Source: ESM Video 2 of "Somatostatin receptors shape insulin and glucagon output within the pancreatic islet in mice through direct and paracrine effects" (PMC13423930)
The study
The authors image isolated mouse islets carrying genetically encoded calcium or cAMP sensors, and test how somatostatin, a hormone secreted by delta cells, acts on alpha cells (glucagon) and beta cells (insulin).

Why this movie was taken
It goes with the calcium experiment on intact islets. One islet from a β-actin-Cre × GCaMP6s mouse is shown; alpha, beta and delta cells all express GCaMP6s (green, brighter when cytosolic calcium rises). The islet is perfused continuously and imaged with a 60× oil objective. Solutions used in the experiment include 5.5 mM glucose, 16.8 mM glucose, an amino acid mixture (glutamine, alanine, arginine, 2 mM each), 100 nM somatostatin-14 and adrenaline; adrenaline is used to tell alpha from beta cells. An on-screen label gives the current solution. The printed clock runs from 0 to 138 min. No scale bar is visible in the two frames seen. The movie opens with a flashing-pattern warning. The audio tracks mean intensity: lower pitch beta cells, higher pitch alpha cells.

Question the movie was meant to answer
How does calcium in the different islet cells change, if at all, under each solution?

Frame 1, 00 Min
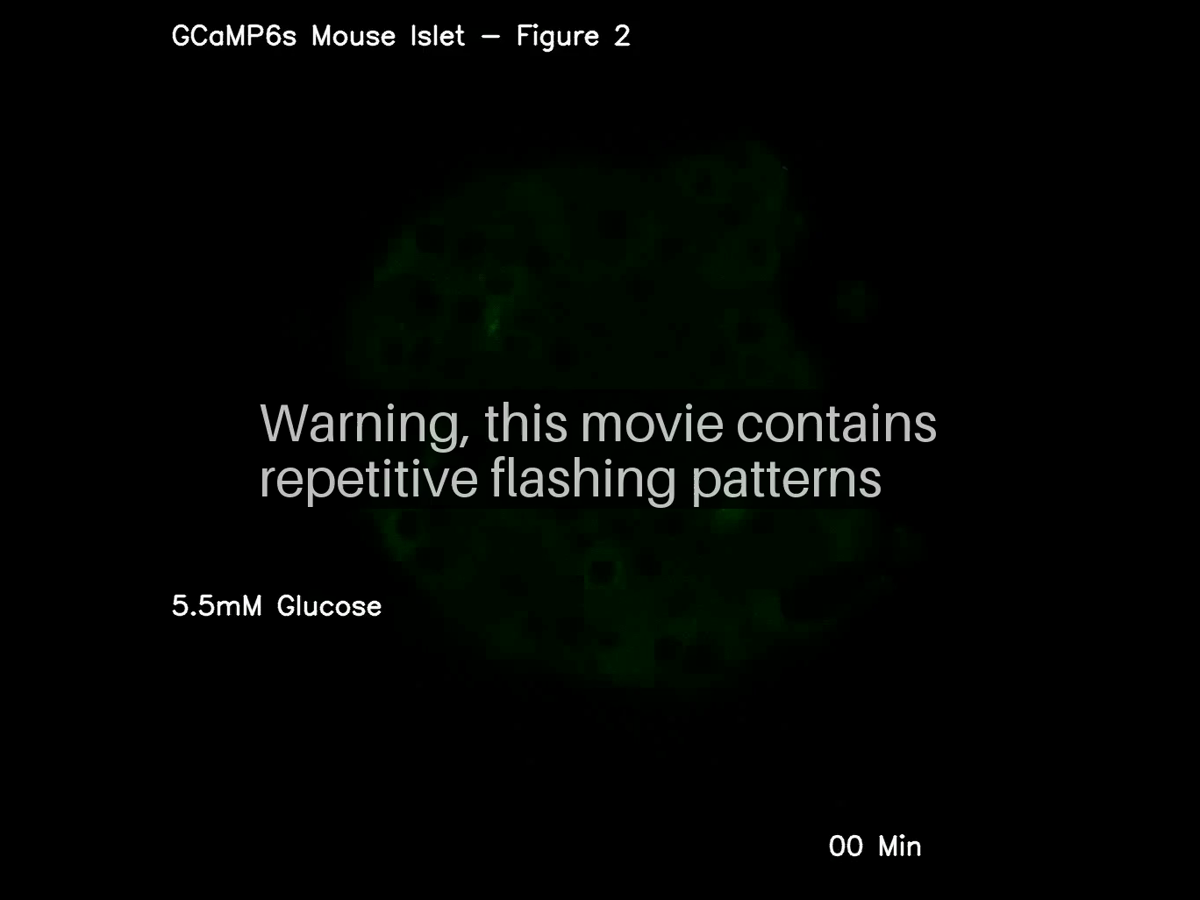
The islet is a small endocrine organ that is resting at 5.5 mM glucose, with cytosolic calcium low in most of its cells. In mice, beta cells form most of the islet core, while alpha and delta cells lie mainly toward the mantle. Beta cells metabolise glucose to ATP, which closes KATP channels; the membrane depolarises, calcium enters through voltage-gated channels and insulin is released. Gap junctions make the beta cells fire together. Alpha cells are electrically active on their own and respond to amino acids and adrenaline. Delta cells release somatostatin, whose Gi-coupled receptors can open GIRK potassium channels, inhibit calcium channels and lower cAMP. The experiment asks how far this brake reaches calcium in each cell type when glucose or amino acids are driving it.

GCaMP6s is faint across the islet, with nuclei showing as dark holes because the sensor stays mostly in the cytosol. This fits beta cells below their firing threshold, usually about 6–7 mM in mouse. A few single cells, one inside the islet and others nearer its edge, are brighter and may be active alpha or delta cells, but uneven sensor expression could look the same. One frame cannot show oscillations, and only the later adrenaline response can help identify alpha cells.

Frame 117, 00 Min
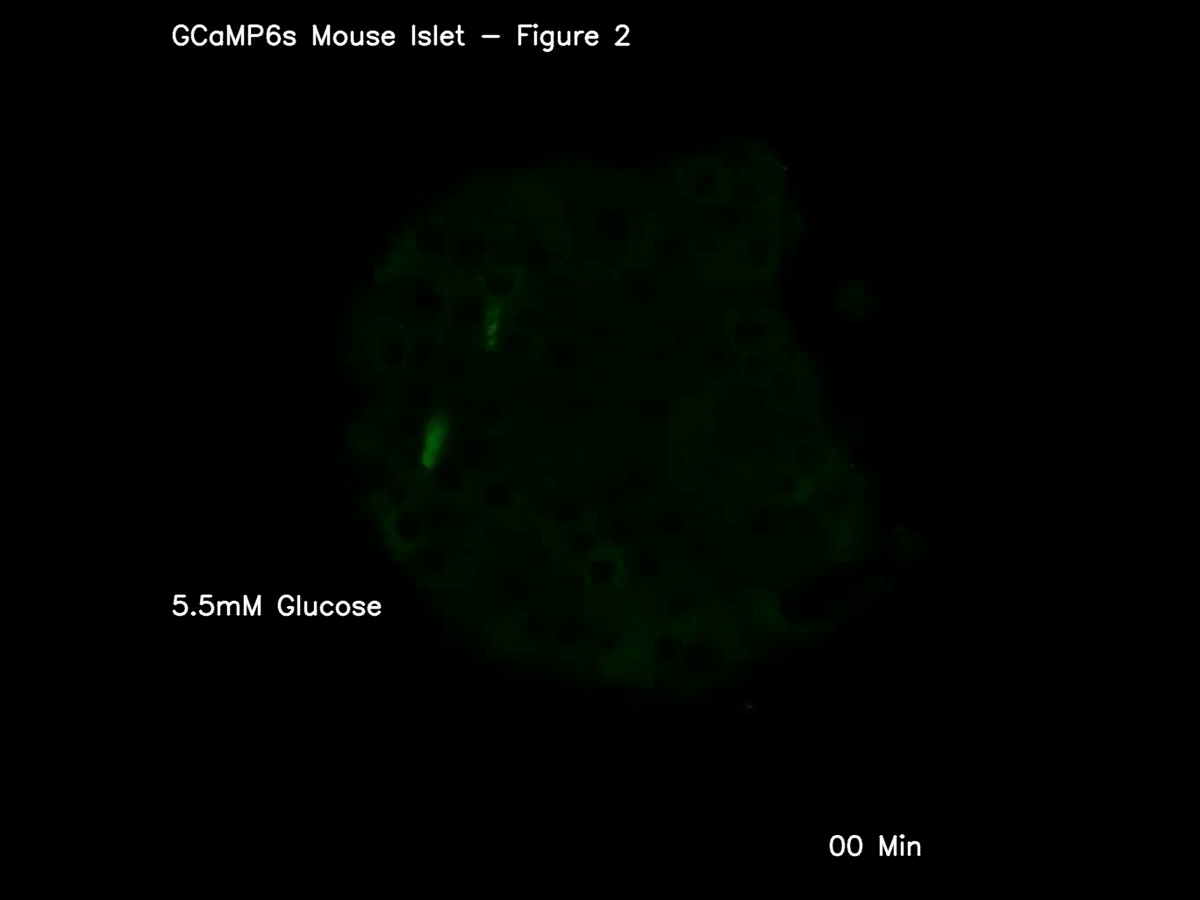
The islet is still at rest: most cells, presumably beta cells, hold cytosolic calcium low and none fire together, as expected if 5.5 mM glucose leaves most KATP channels open. Against that quiet background, a slender cell inside the islet margin has clearly high GCaMP6s signal while its immediate neighbours stay dim. Calcium there is probably raised by that cell's own activity, without spreading through the gap junctions that link beta cells. The warning text covered this cell before, so its onset cannot be dated.

An alpha or delta cell is plausible, since both can be active at this glucose level. However, β-actin-Cre is broadly active, so a capillary endothelial cell or pericyte could also carry the sensor and would suit the narrow shape. The other bright cell noted earlier persists with a grainy signal, which may be partly autofluorescent granules rather than calcium. Repeated transients and the adrenaline response would help separate these possibilities.

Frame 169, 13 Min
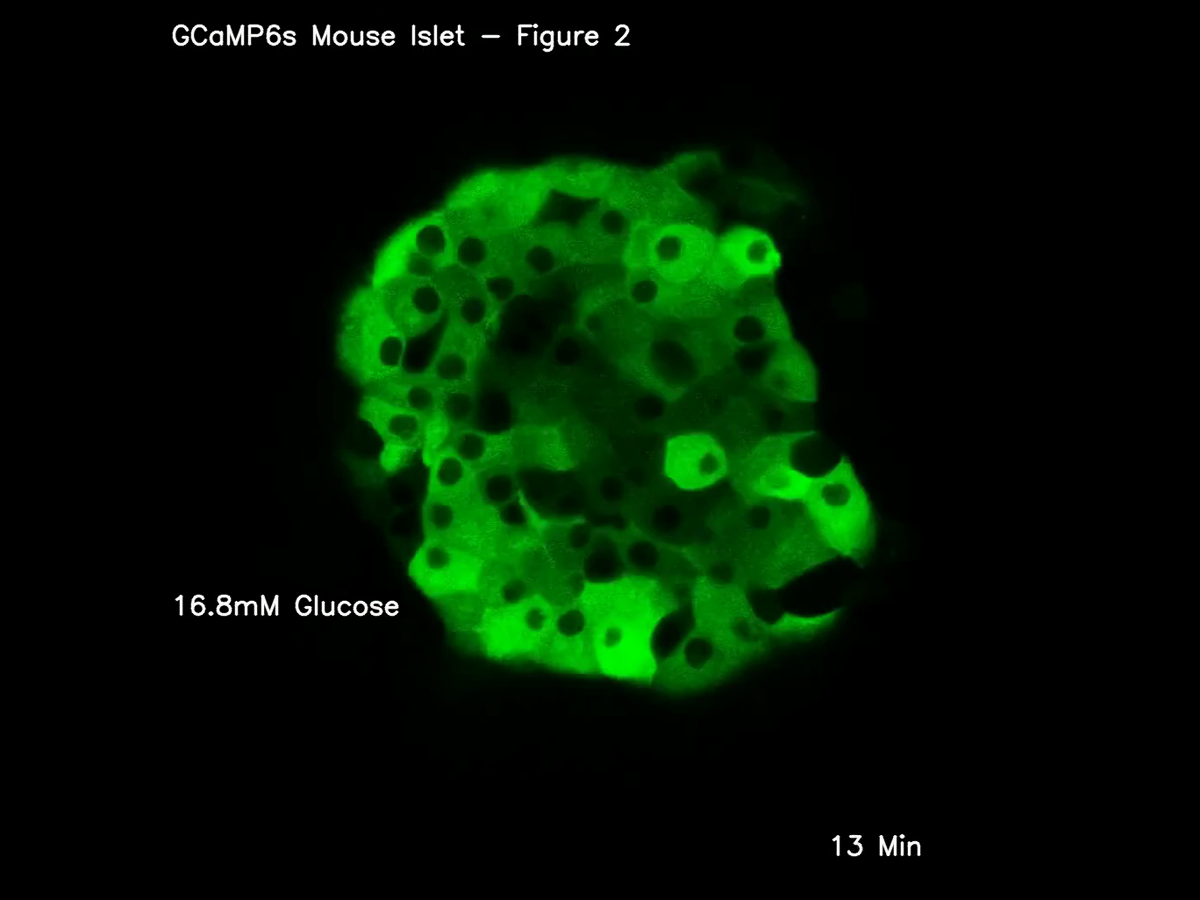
The islet has switched from rest to a near-global calcium response, and the rim leads. One margin cell rises at 12 min; the label reads 16.8 mM glucose from 12.5 min, much of the rim is high by 13, and most of the section is high half a minute later. The core reaches half its rise about 24 s after the rim. These are presumably beta cells. Glucose metabolism raises ATP, KATP channels close and voltage-gated calcium entry follows, with gap junctions helping to recruit neighbours. This is probably the large first-phase rise that normally triggers insulin release.

The late core could reflect slower glucose arrival, lower excitability or optical depth. Dark cells could be non-beta, unresponsive or poorly expressing.

During the quiet 5.5 mM period, the slender cell's calcium fell and recovered independently. A thin curved process also flashed at least six times, each flash lasting a sample or two. It now borders a dark, elongated space, so it may be a pericyte or endothelial cell along a capillary. The grainy cell also shows a ring around its nucleus that varies, while the granules in its tail stay fairly constant and may be autofluorescent.

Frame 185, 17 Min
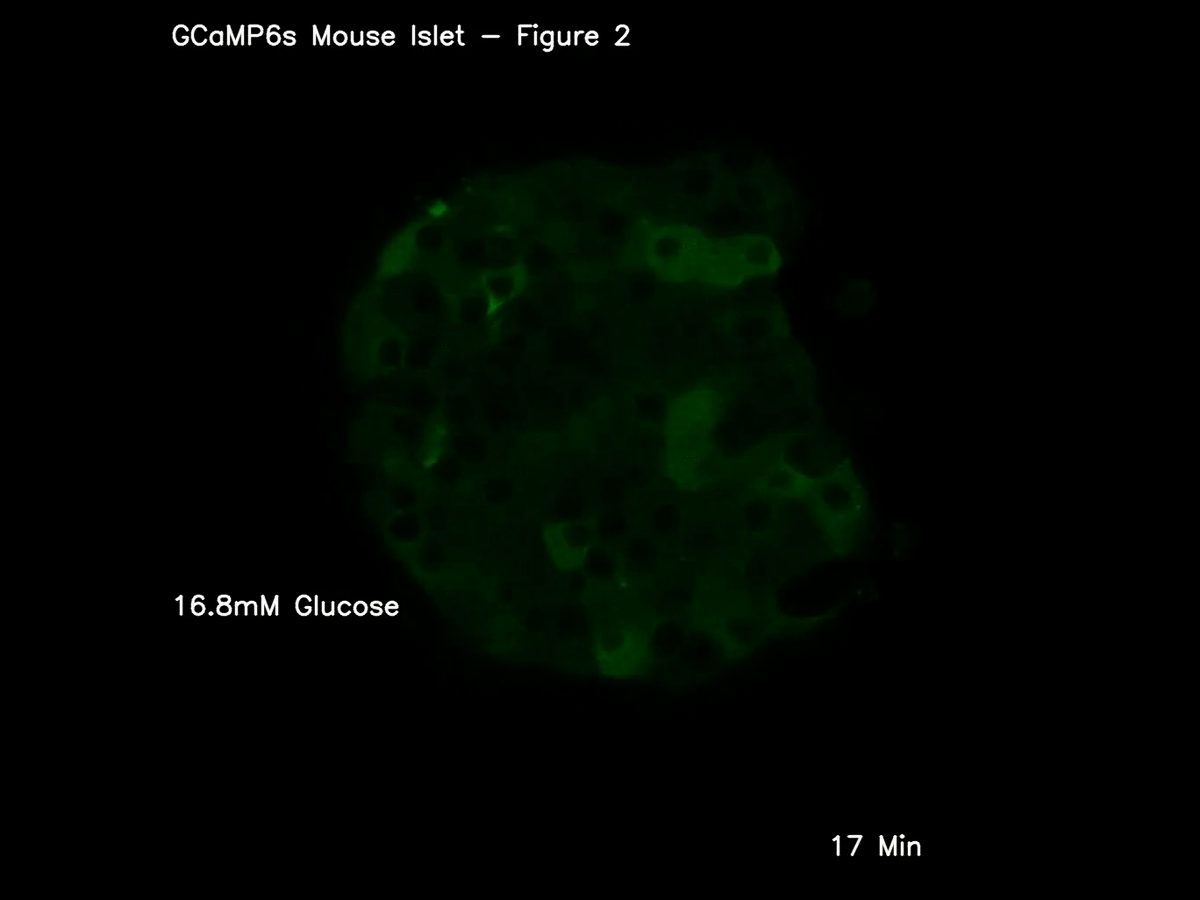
The islet completes its first large calcium response and then falls nearly quiet, although glucose is still 16.8 mM. By 14 min the core has joined the mantle at high GCaMP6s signal, so its earlier dimness was mostly late recruitment, probably from slower glucose arrival or metabolism, rather than optical depth. From 15 to 17 min most cells, presumably beta cells, drop together to a low level. Nuclei and borders stay recognisable, so focus loss is unlikely to explain the fall.

Known brakes could produce this trough: calcium uptake into the ER, calcium-activated potassium current, and ATP use that reopens some KATP channels. In mouse islets it often precedes second-phase oscillations, not yet seen here.

Some cells follow their own timing. One interior cell stays bright at 15–16 min as its neighbours fade. The grainy cell seen at rest, now clearly triangular with a tapering process, flares at 16 min as the islet falls, is briefly lost at 17 and faintly returns. Its process and its timing set it apart from the coupled beta cells; it may be a delta cell, an alpha cell or a perivascular cell.

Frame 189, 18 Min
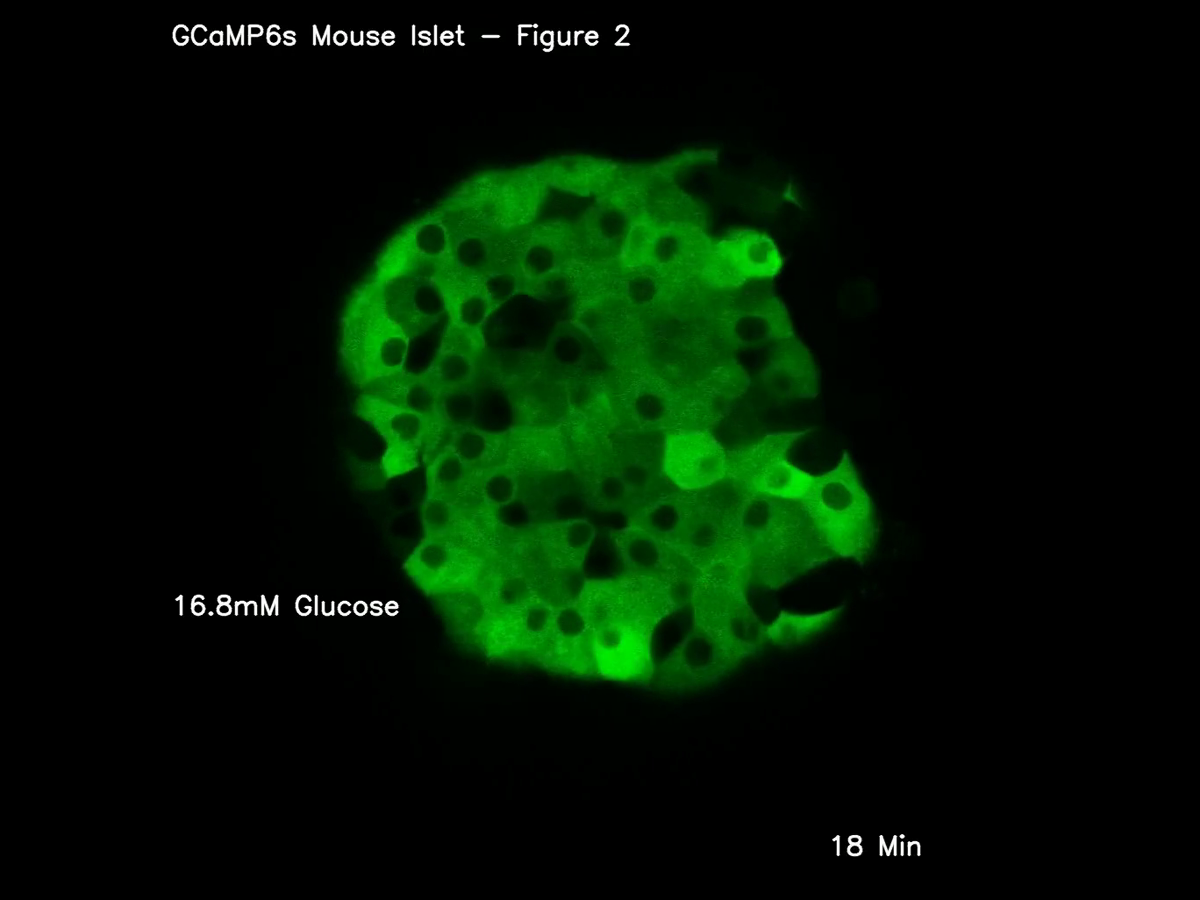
The islet re-fires: by 18 min GCaMP6s climbs from the trough to a high level in most cells, presumably beta cells, with glucose still at 16.8 mM. This recovery supports a reversible brake rather than damage or bleaching. KATP channels probably closed again as ATP recovered and calcium-activated potassium current waned, letting voltage-gated calcium entry restart. It may open the second-phase oscillations, but one cycle does not establish a rhythm.

Recruitment is now almost simultaneous. The core reaches half its rise only about 7 s after the rim, against 24 s in the first response, so the long delay then probably came mostly from glucose arriving or being metabolised later in the core. Once the whole islet is in high glucose, gap junctions can spread depolarisation quickly. The early bright cells were already faintly brighter in the trough, so they could be leaders or simply express more sensor.

The triangular cell with the tapering process shows at 18 min as the islet rises and loses its prominence as its neighbours peak. Some polygonal cells stay dark, perhaps non-beta or sensor-poor.

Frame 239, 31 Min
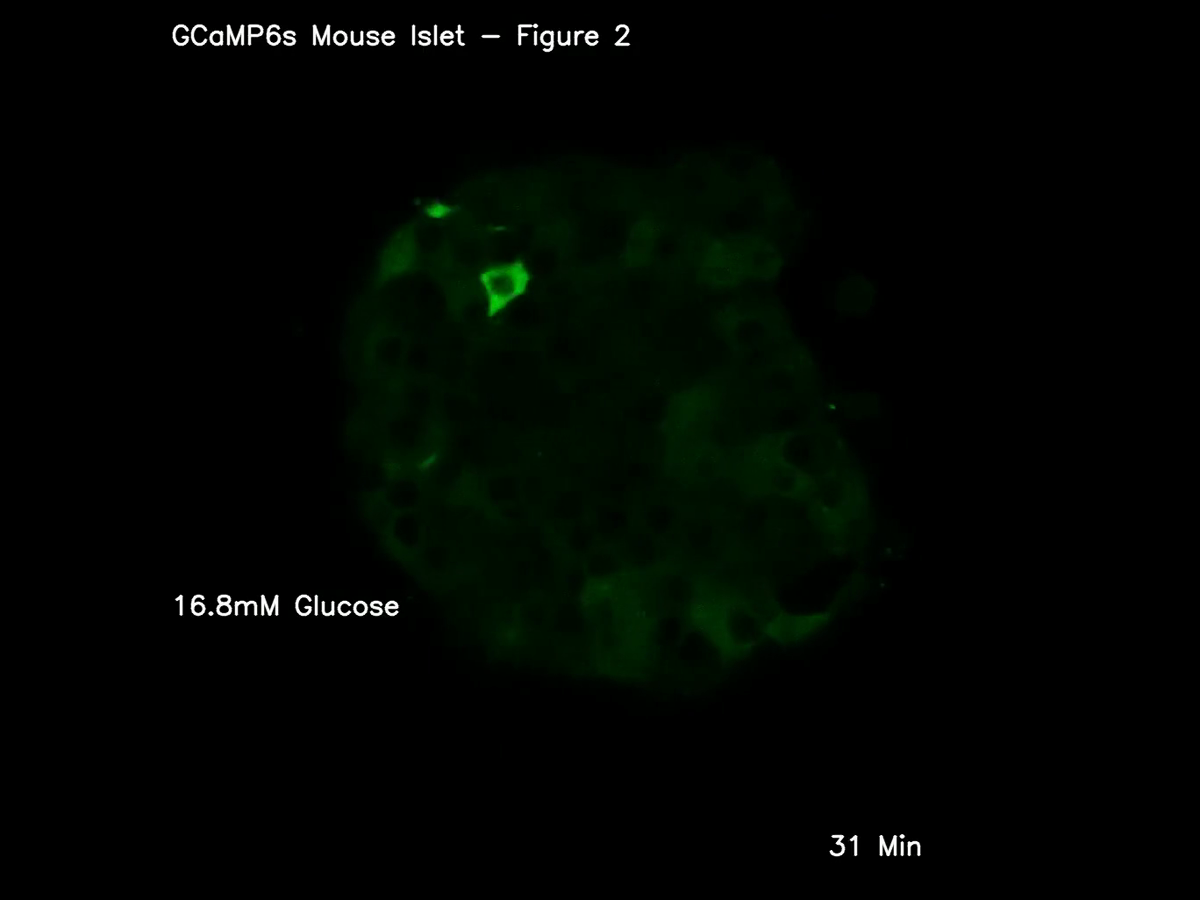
The islet has moved into second-phase oscillations. Most cells, presumably beta cells, rise and fall together, with a shallow dip near 20 min and clearer troughs near 22, 24.5, 27.5 and 31 min. The cycle is therefore about 2–3.5 min and is lengthening. In mouse islets, such rhythms arise from metabolic swings that open and close KATP channels, plus calcium feedback. Many of these falls are incomplete, so calcium entry often resumes before cells have fully cleared the last load.

The core joins each rise within a few seconds of the rim, so coupling recruits the whole section. The ends of the active phases are less uniform. At 26.5 min cells along the lower rim stay high while the core falls, and at 29 min the core dips briefly and recovers while the rim stays high. Stronger drive in those rim cells could hold them active longer.

The triangular cell peaks at 22, 26.5 and 31 min, as the islet falls or is quiet, but is silent in the trough at 24.5. A small spot at the margin brightens with it and may be part of the same cell. It may be an alpha or delta cell, or a perivascular cell. The detached round cell flashes at 22.5 min, outside the network.

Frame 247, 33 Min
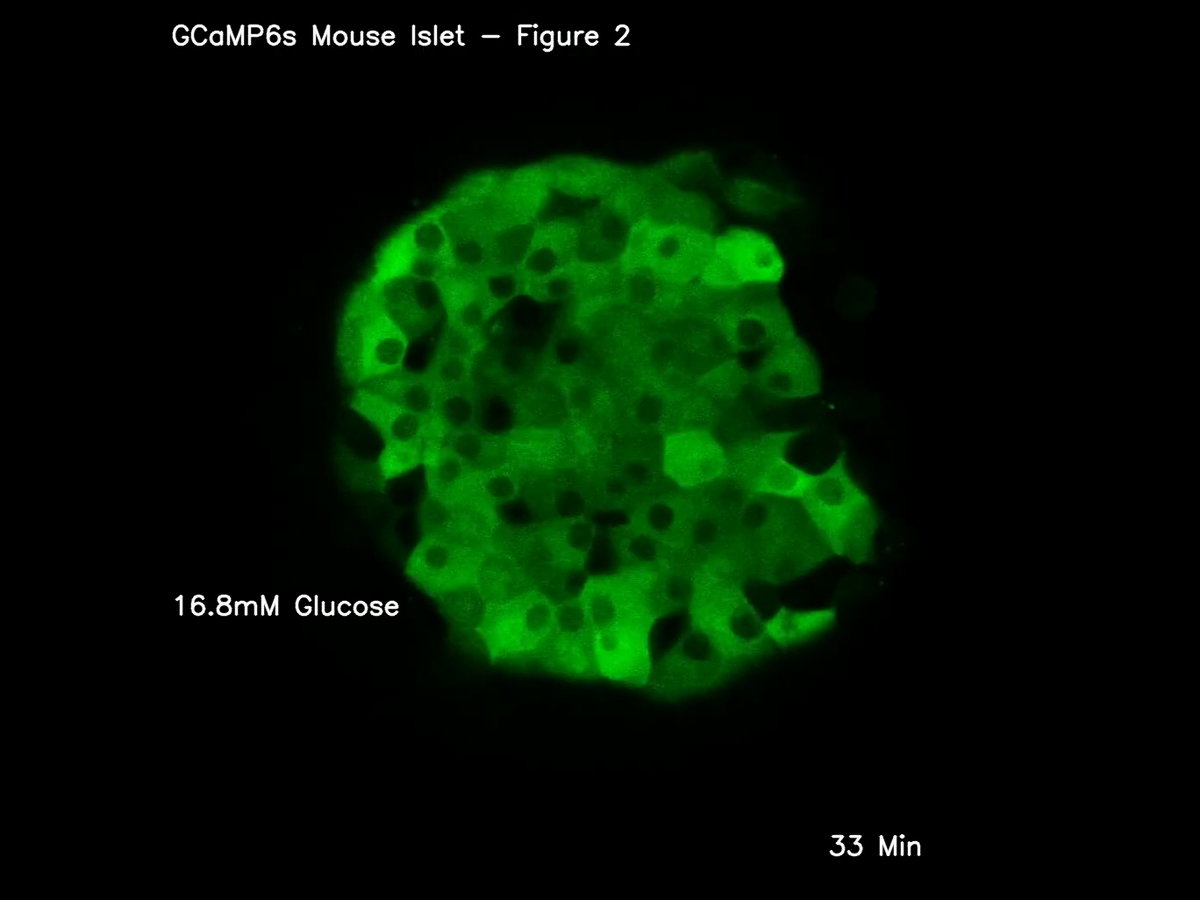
The islet recruits almost its whole beta-cell network again. The cells, presumably beta, climb from a deep trough at 31 min to high GCaMP6s by 33. Scattered rim and flank cells brighten first, but the core reaches half its rise only about 6 s after the rim, so the wave is close to simultaneous. KATP channels probably close again as ATP recovers, and gap junctions let the first cells to reach threshold carry their neighbours. This peak comes about 4 min after the last, longer than the 2–3 min between earlier peaks. Metabolic recovery may be taking longer in each cycle, though sparse sampling limits the estimate.

The triangular cell is brightest at the bottom of the trough, loses its signal as the islet starts to rise, briefly reappears at 32 min and fades again by 33. It therefore favours quiet periods without keeping strict antiphase. Somatostatin or beta-cell products could restrain it, but spontaneous transients would look similar. Several dark profiles never join; they may be silent non-beta cells, sensor-poor cells or vessel spaces.

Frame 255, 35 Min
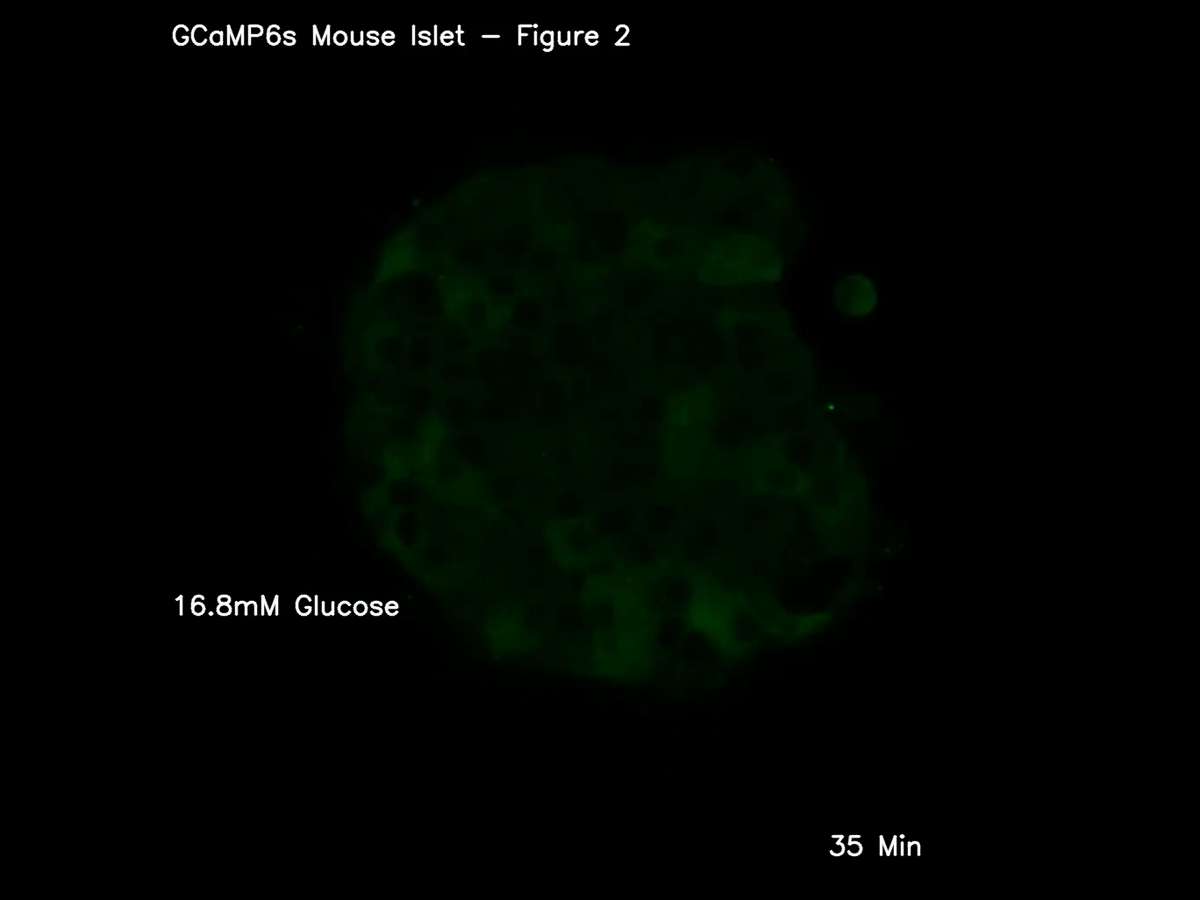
The islet shuts off its calcium entry again in 16.8 mM glucose, ending the wave that recruited nearly every beta cell. GCaMP6s stays high at 33 min, then halves within about half a minute and is near silent by 35. Rim and core reach half their fall within a few seconds of each other, so the presumed beta cells repolarise together. Gap junctions probably spread the end of the active phase, as KATP or calcium-activated potassium channels regain control. Troughs near 31 and 35 min are now about 4 min apart, against 2–3.5 min earlier, so the rhythm is slowing.

As its neighbours fall, the triangular cell flares weakly at 34 min and is gone by 35. It was dark at the beta-cell peak, so at least one dark profile is a sensor-expressing cell with low calcium. Its silence at the bottom of this trough shows that beta-cell quiet alone is not enough to activate it. A round cell detached from the islet also brightens by 34 min, outside the coupled network. Cell outlines change by 35, so a focal shift may exaggerate the final dimming.

